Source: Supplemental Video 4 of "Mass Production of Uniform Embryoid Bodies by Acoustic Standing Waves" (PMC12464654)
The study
The authors place suspended human induced pluripotent stem cells (hiPSCs, line NP0040-8) in a square PMMA chamber with one piezoelectric ceramic glued to each of its four walls, apply ultrasound without a scaffold, and test how frequency, cell number and exposure time affect the cells.

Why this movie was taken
It appears to be the live camera recording of cells in the chamber around ultrasound activation. The caption gives only the video number, so this is inferred from the frames and methods. Unlabelled cells in E8 medium are filmed in greyscale with a telecentric lens, in a single panel; there is no fluorescent marker. Two devices were filmed this way: about 2 MHz (6 million cells in 3 mL) and about 1 MHz (10 million cells in 4 mL); which one is shown is not stated. The paper's still images cover up to 60 s of ultrasound, but the movie's frame interval, playback speed and scale are not given.

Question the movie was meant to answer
How does the distribution of the suspended cells change over time, if at all, when ultrasound is applied?

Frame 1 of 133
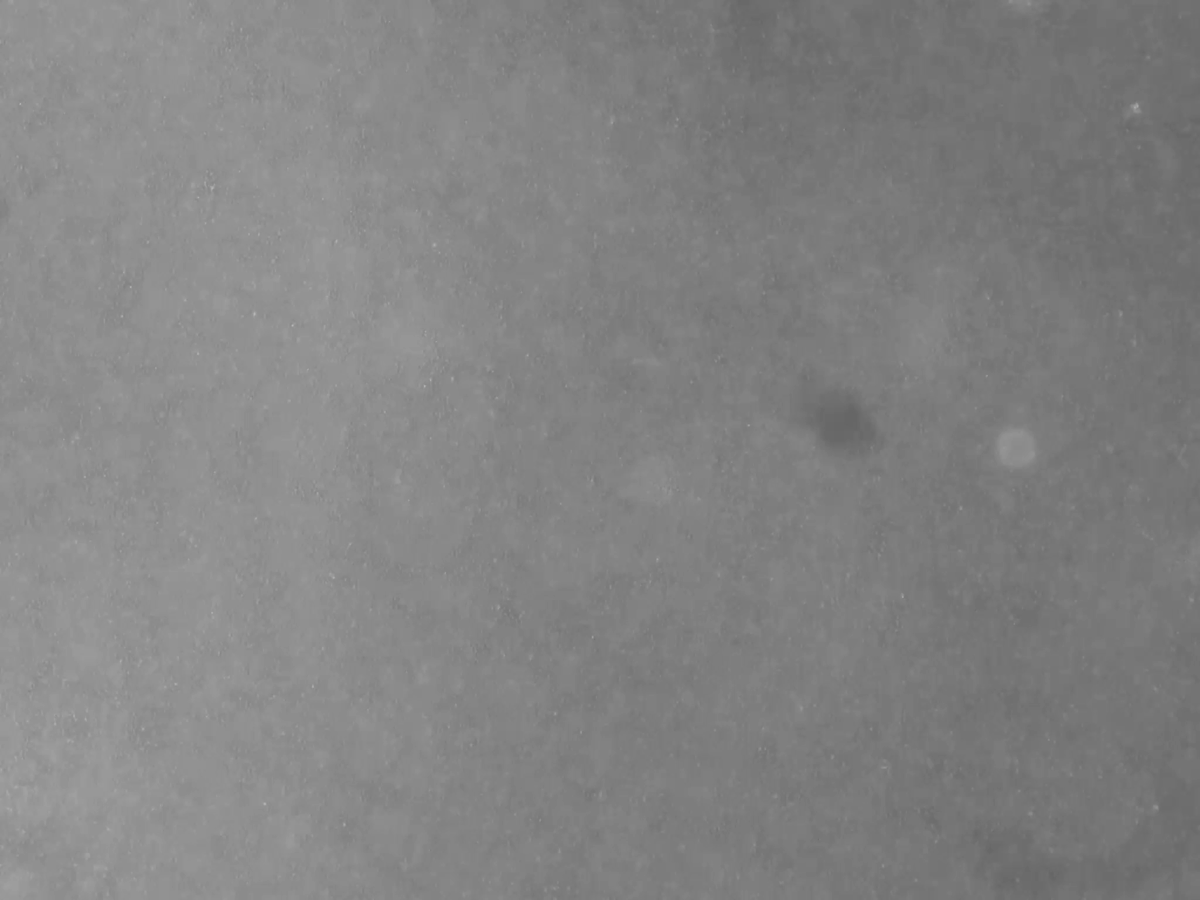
The system is a suspension of human induced pluripotent stem cells, millions of them in a few millilitres of E8 medium, with no scaffold to hold them. Pluripotent stem cells are normally epithelial-like and bind their neighbours through E-cadherin. In other work, suspended cells that meet and stick through these junctions compact into embryoid bodies, over hours rather than seconds. Without an outside force, encounters depend on settling, convection and chance collision.

The experiment probes whether sound can replace chance. Mammalian cells are usually slightly denser and less compressible than medium, so a standing wave should push them toward pressure nodes half a wavelength apart, about 0.75 mm at 1 MHz or 0.37 mm at 2 MHz. Two crossed pairs of transducers could make this a grid. Any such movement would be passive; adhesion would be the cells' own later contribution.

At present the cells appear dispersed: fine specks, probably single cells or small clumps seen by light scattering, lie throughout the field, and the close-up shows only irregular local patches, with no repeating lines or clusters. This fits a suspension not yet organised by sound, though one frame cannot show whether the ultrasound is on or whether the cells are drifting.

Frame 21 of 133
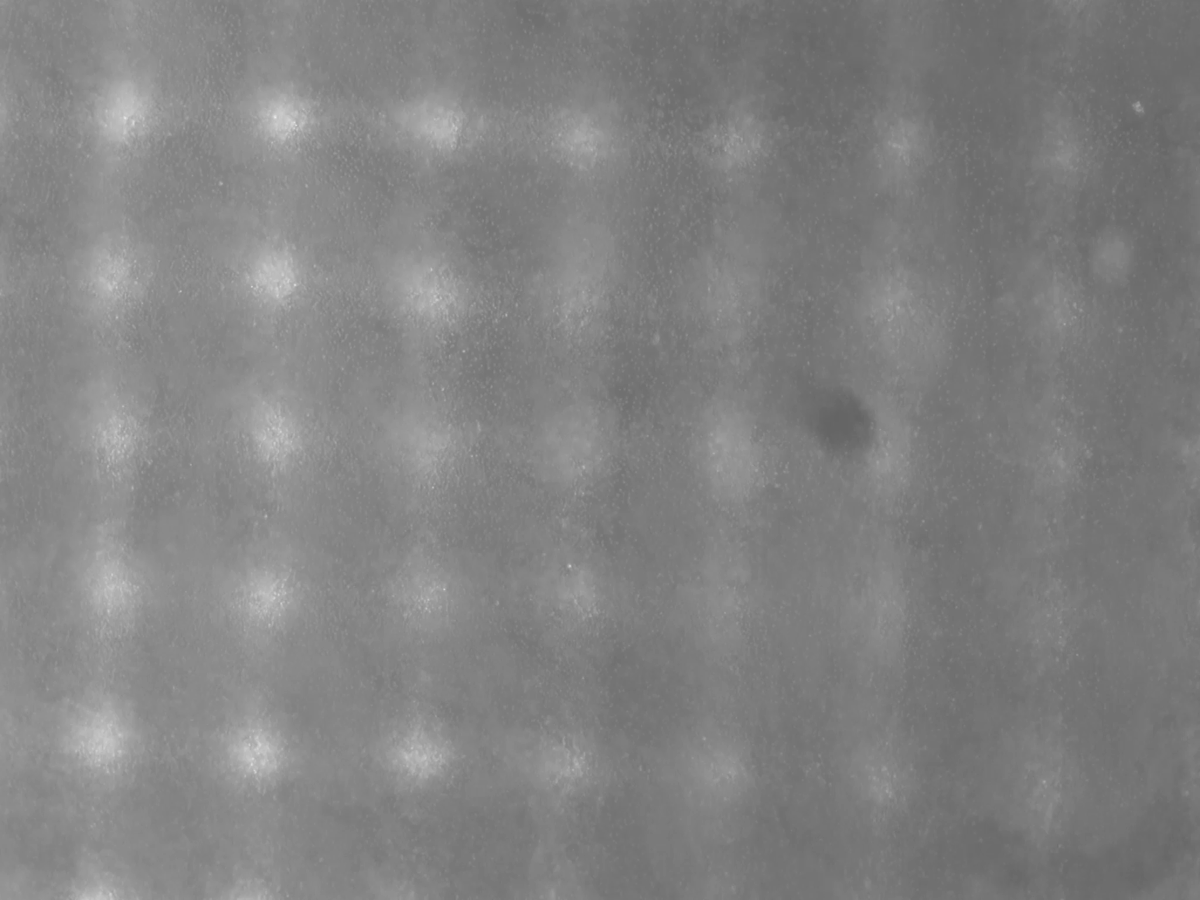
The suspended stem cells are now being gathered into a square lattice of loose clusters, so ultrasound has almost certainly come on during this interval. The cells are evenly dispersed at first. Faint periodic patches emerge by about frame 11, just as a blurred round object that had been nearly still begins to travel, and by frames 16 to 21 the cells sharpen into regular rows and columns as the suspension between them thins.

Such even spacing points to acoustic radiation force from two crossed standing waves driving cells to pressure nodes; settling or adhesion would not make a lattice. The spacing is about twice that in the companion recording made through the same optics (Supplemental Video 5), so this is most likely the 1 MHz device, with clusters about 0.75 mm apart. The clusters appear first and look denser on one side, probably from an uneven sound field, though illumination is uneven too. Weaker bands of cells join neighbouring clusters, mostly along columns, perhaps because the force along that axis is weaker.

The cells inside remain grainy and diffuse-edged: they are crowded together, with no sign yet of compaction or junctions.

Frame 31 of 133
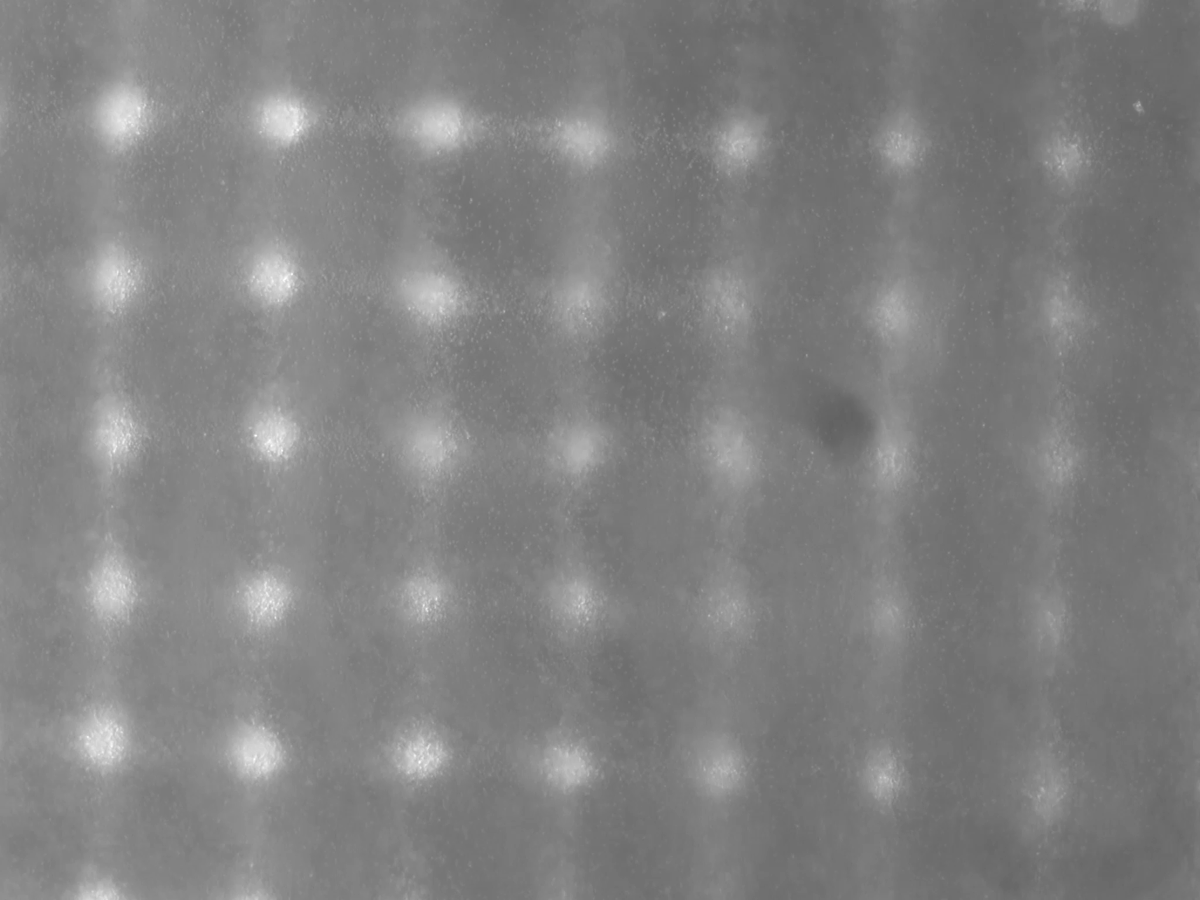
The sound field is still filling the same traps: stem cells keep moving into the existing nodes, and no new pattern forms. Each cluster becomes denser and more sharply bounded with little shift, as expected if fixed standing waves, not flow or cell crawling, set the positions. On the fainter side, clusters that were barely distinct at frame 21 are now clear spots. Nodes therefore exist there too but fill later, which supports a weaker local sound field, although dimmer lighting may exaggerate the difference.

Bands of cells still link neighbours along the columns, while the squares between keep emptying. The crossings already far outshine the bands, so lines and crossings fill together rather than in two separate steps. Cells are probably confined across each column quickly and slide along it more slowly toward the crossings, where the two waves' forces balance.

Each spot may be a stack of cells through the liquid's depth, since the crossed waves confine mainly sideways. The clusters remain granular: packing has brought cells close enough for cadherin contacts, perhaps, but adhesion is not shown.

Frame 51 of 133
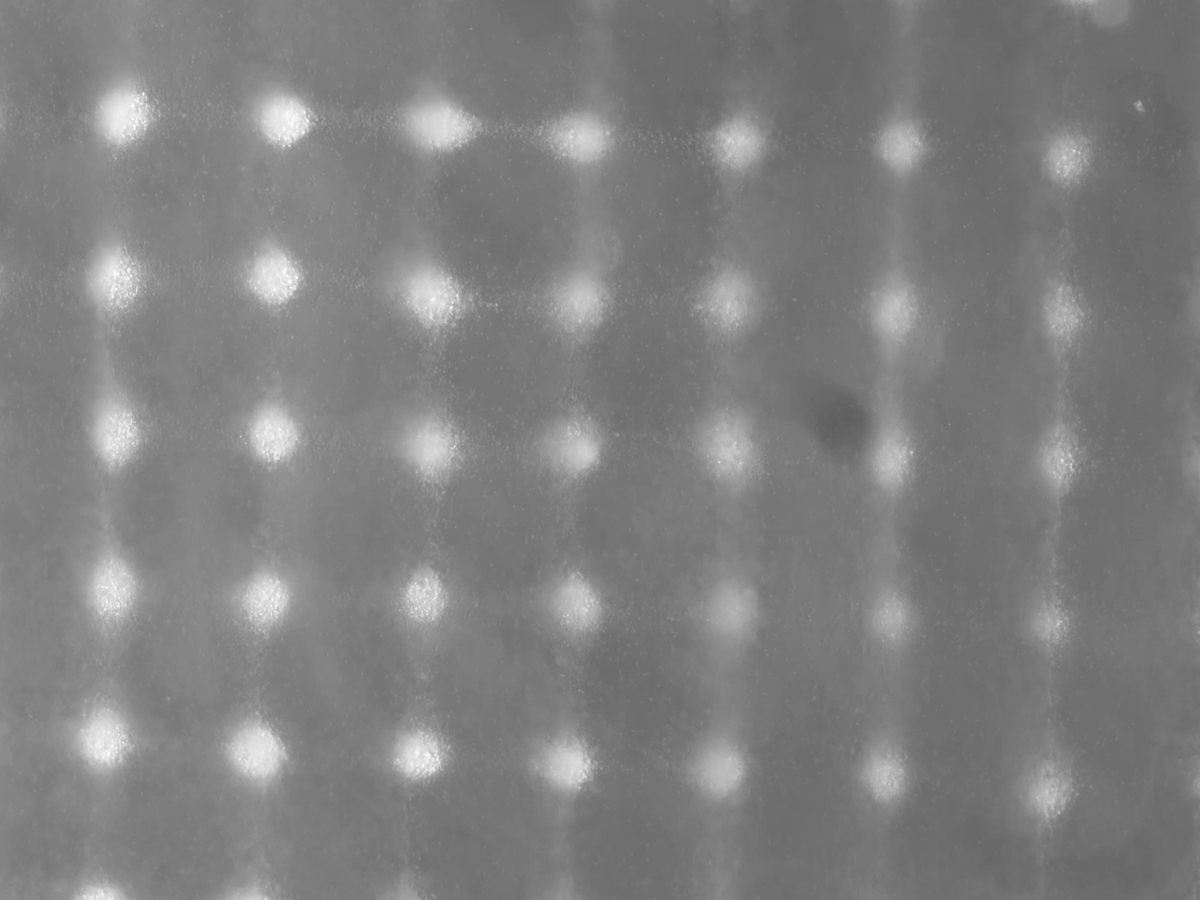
The stem cells are still being harvested by the same traps, but the process is now refinement: no node appears or shifts, and every cluster gains cells and packs tighter. In scattered light the dense and faint sides gain about equally, which is roughly a quarter more for the densest clusters but nearly half as much again for those in the middle and on the fainter side. The late-filling nodes are therefore catching up only in proportion. A weaker local field would give this: slower delivery to the same kind of trap.

Most of the broad bands along the columns narrow, and in the faintest column they become a thin thread of cells between nodes. This fits quick confinement onto the column and slower sliding along it to the crossings.

In the close-up, one cluster goes from a diffuse haze to a compact disc with a distinct edge and resolved grains, whereas some neighbours stay smooth and blurred, probably because their cells sit at another depth. As cells come close, sound scattered between them may add short-range attraction. The visible grains suggest packed individual cells or small clumps; nothing yet shows that they have adhered.

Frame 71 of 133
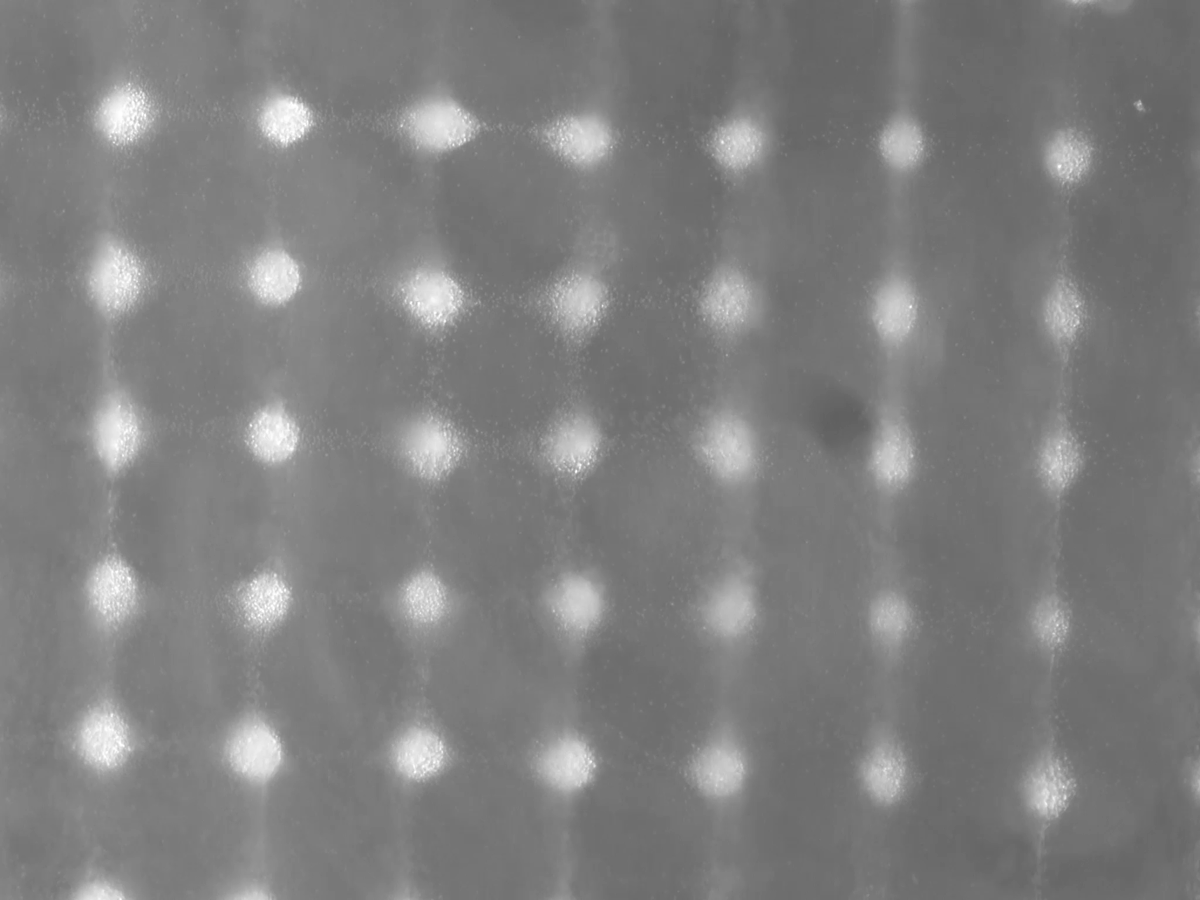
The cell pattern is approaching a steady state: the stem cells stay in the same traps, and only stragglers are still being drawn in. No cluster moves, splits or merges, so the sound field is probably still on and stable. With most nearby cells already collected, the slow pace probably reflects a dwindling supply.

The clearest change is along the columns. Between two clusters at the lattice edge, a broad haze of cells narrows to a thin, grainy thread, again fitting confinement onto the column and slower sliding to the crossings. Many clusters on both edges of the lattice are stretched along their column, and two neighbours in one row are stretched along that row, so the trap probably differs in stiffness from node to node.

Some clusters on the fainter side remain small and sparse, so the earlier "catching up" was only partial; weaker force or fewer local cells could explain this. Grains remain visible inside the clusters and their apparent texture varies, through rearrangement or changing depth, so nothing shows that cells have bonded or compacted.

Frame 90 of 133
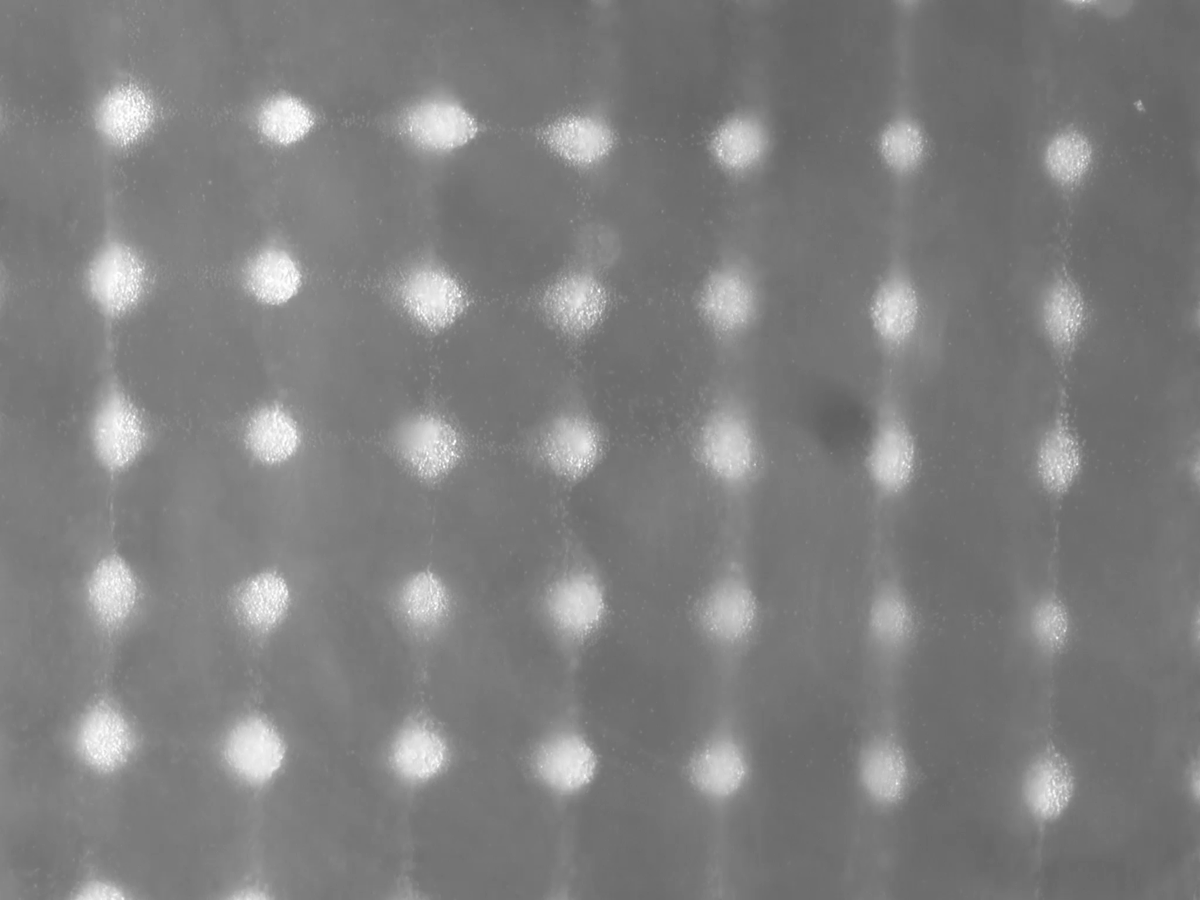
The stem cells are now held close to a steady state: the sound field keeps every cluster in its place, and the clusters barely grow. The remaining activity is in the sparse cells between them. In the edge column on the fainter side, the threads between the upper three clusters become beaded with grains. In the middle of the lattice, a hazy link between two clusters resolves into a thin, grainy thread. Stragglers are therefore still reaching the nodal lines, although some may simply have come into focus.

A loose scatter of cells also persists between two central clusters in one row. Weak force between nodes, or slow acoustic streaming that carries cells back out, could explain why collection is incomplete.

The smallest clusters stay small, which favours a limited local supply or a weak trap over mere delay. The clusters keep their grainy, loose edges and elongated shapes, so their form still looks set by the trap; the smooth rounding expected of adhesive compaction is not seen.

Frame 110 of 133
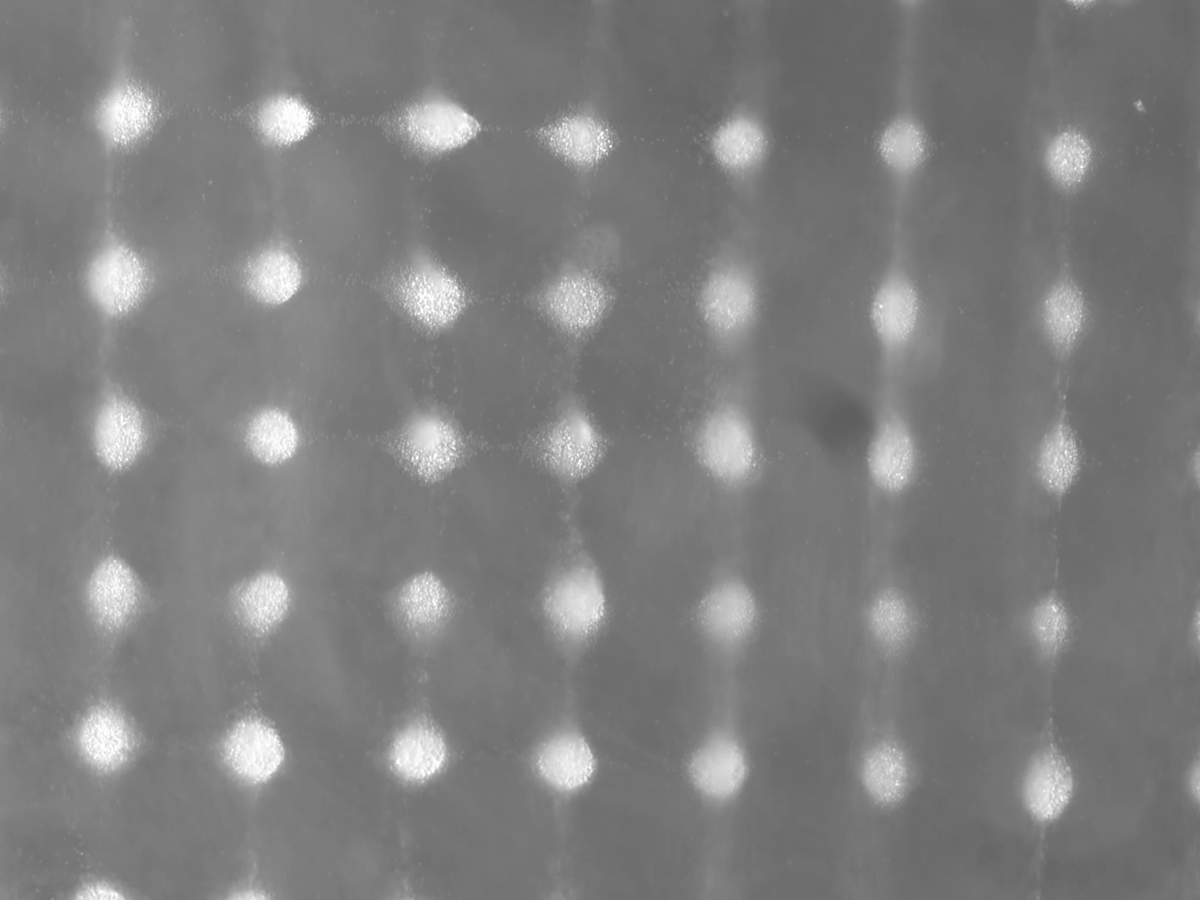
The sound field still holds every stem-cell cluster at its node, and what continues is slow traffic of the last loose cells. In the edge column on the fainter side, the top thread thins and loses most of its grains; the next one empties by about frame 100 and is then a fine thread with a few grains again. On the opposite edge, two grainy threads in the middle of the column fade almost completely. Cells in these links were probably in transit and slid into the clusters, though some may have left the focal plane. Elsewhere links persist: in the close-up, loose cells gather just above a lower cluster, so delivery is uneven rather than finished.

Inside some clusters, a smooth bright patch appears or shifts among the grains while the outline barely changes. Cells are probably rearranging or circulating within the trap, perhaps driven by weak streaming, although a change in depth could look similar. Such mobility would suggest packing without firm adhesion. A few edges look crisper, but the grainy, pointed outlines persist, so compaction is still not shown.

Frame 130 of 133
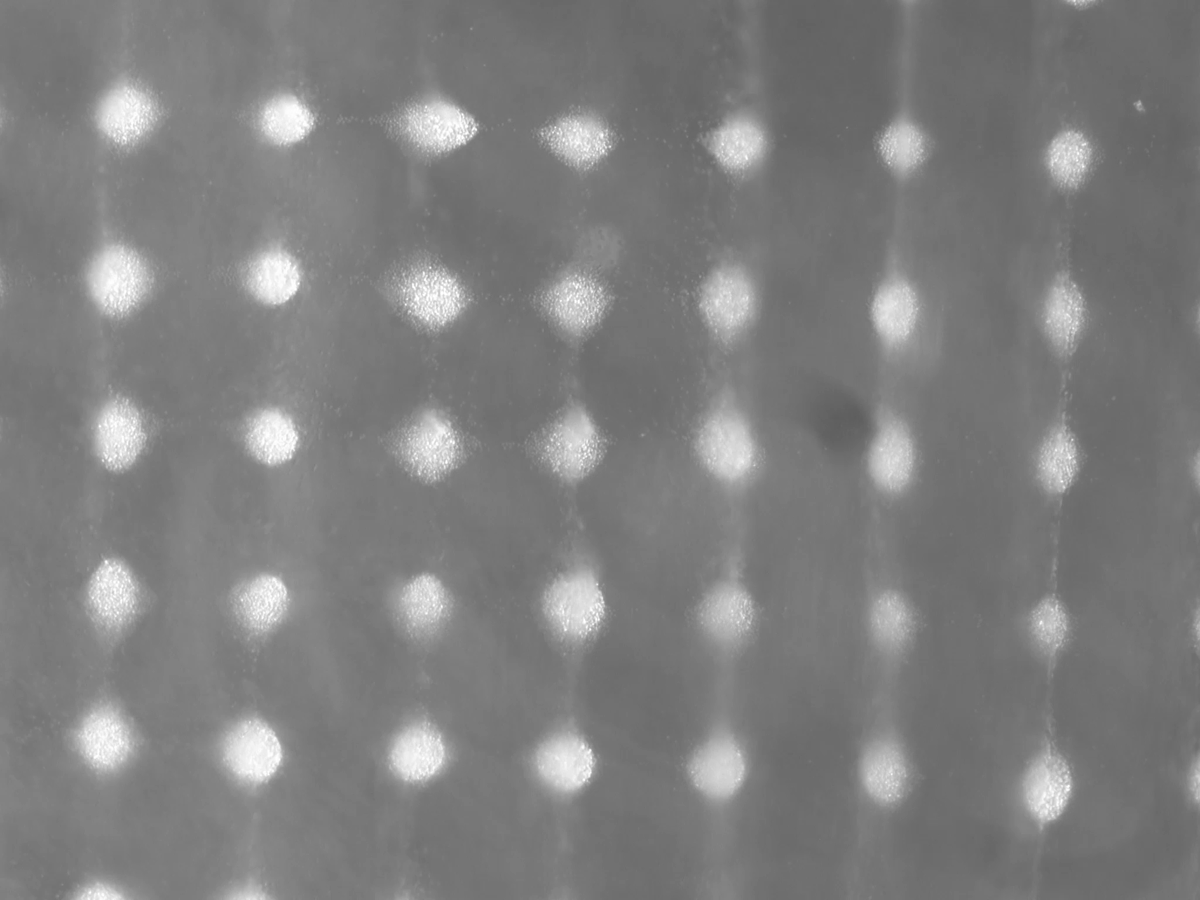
The sound field still holds each stem-cell cluster at its node, while a small population of loose cells keeps circulating between nodes. In the edge column on the fainter side, the threads between the second, third and fourth clusters regain grains, so the thinning noted earlier was not final clearance: these links are resupplied, probably from other depths. On the opposite side, a thread between two clusters sharpens and then fades, and some row links also weaken.

A faint, loose patch moves along a column away from one cluster toward the next. Radiation force alone should pull it to the nearer node, so streaming may be carrying it, or it may be drawn to the next node at another depth.

Inside one cluster, a smooth patch shrinks to a bright spot and then largely fades, again suggesting rearrangement, though a depth change could do the same. Outlines hardly change: the cells have been gathered, but embryoid-body compaction remains undemonstrated.

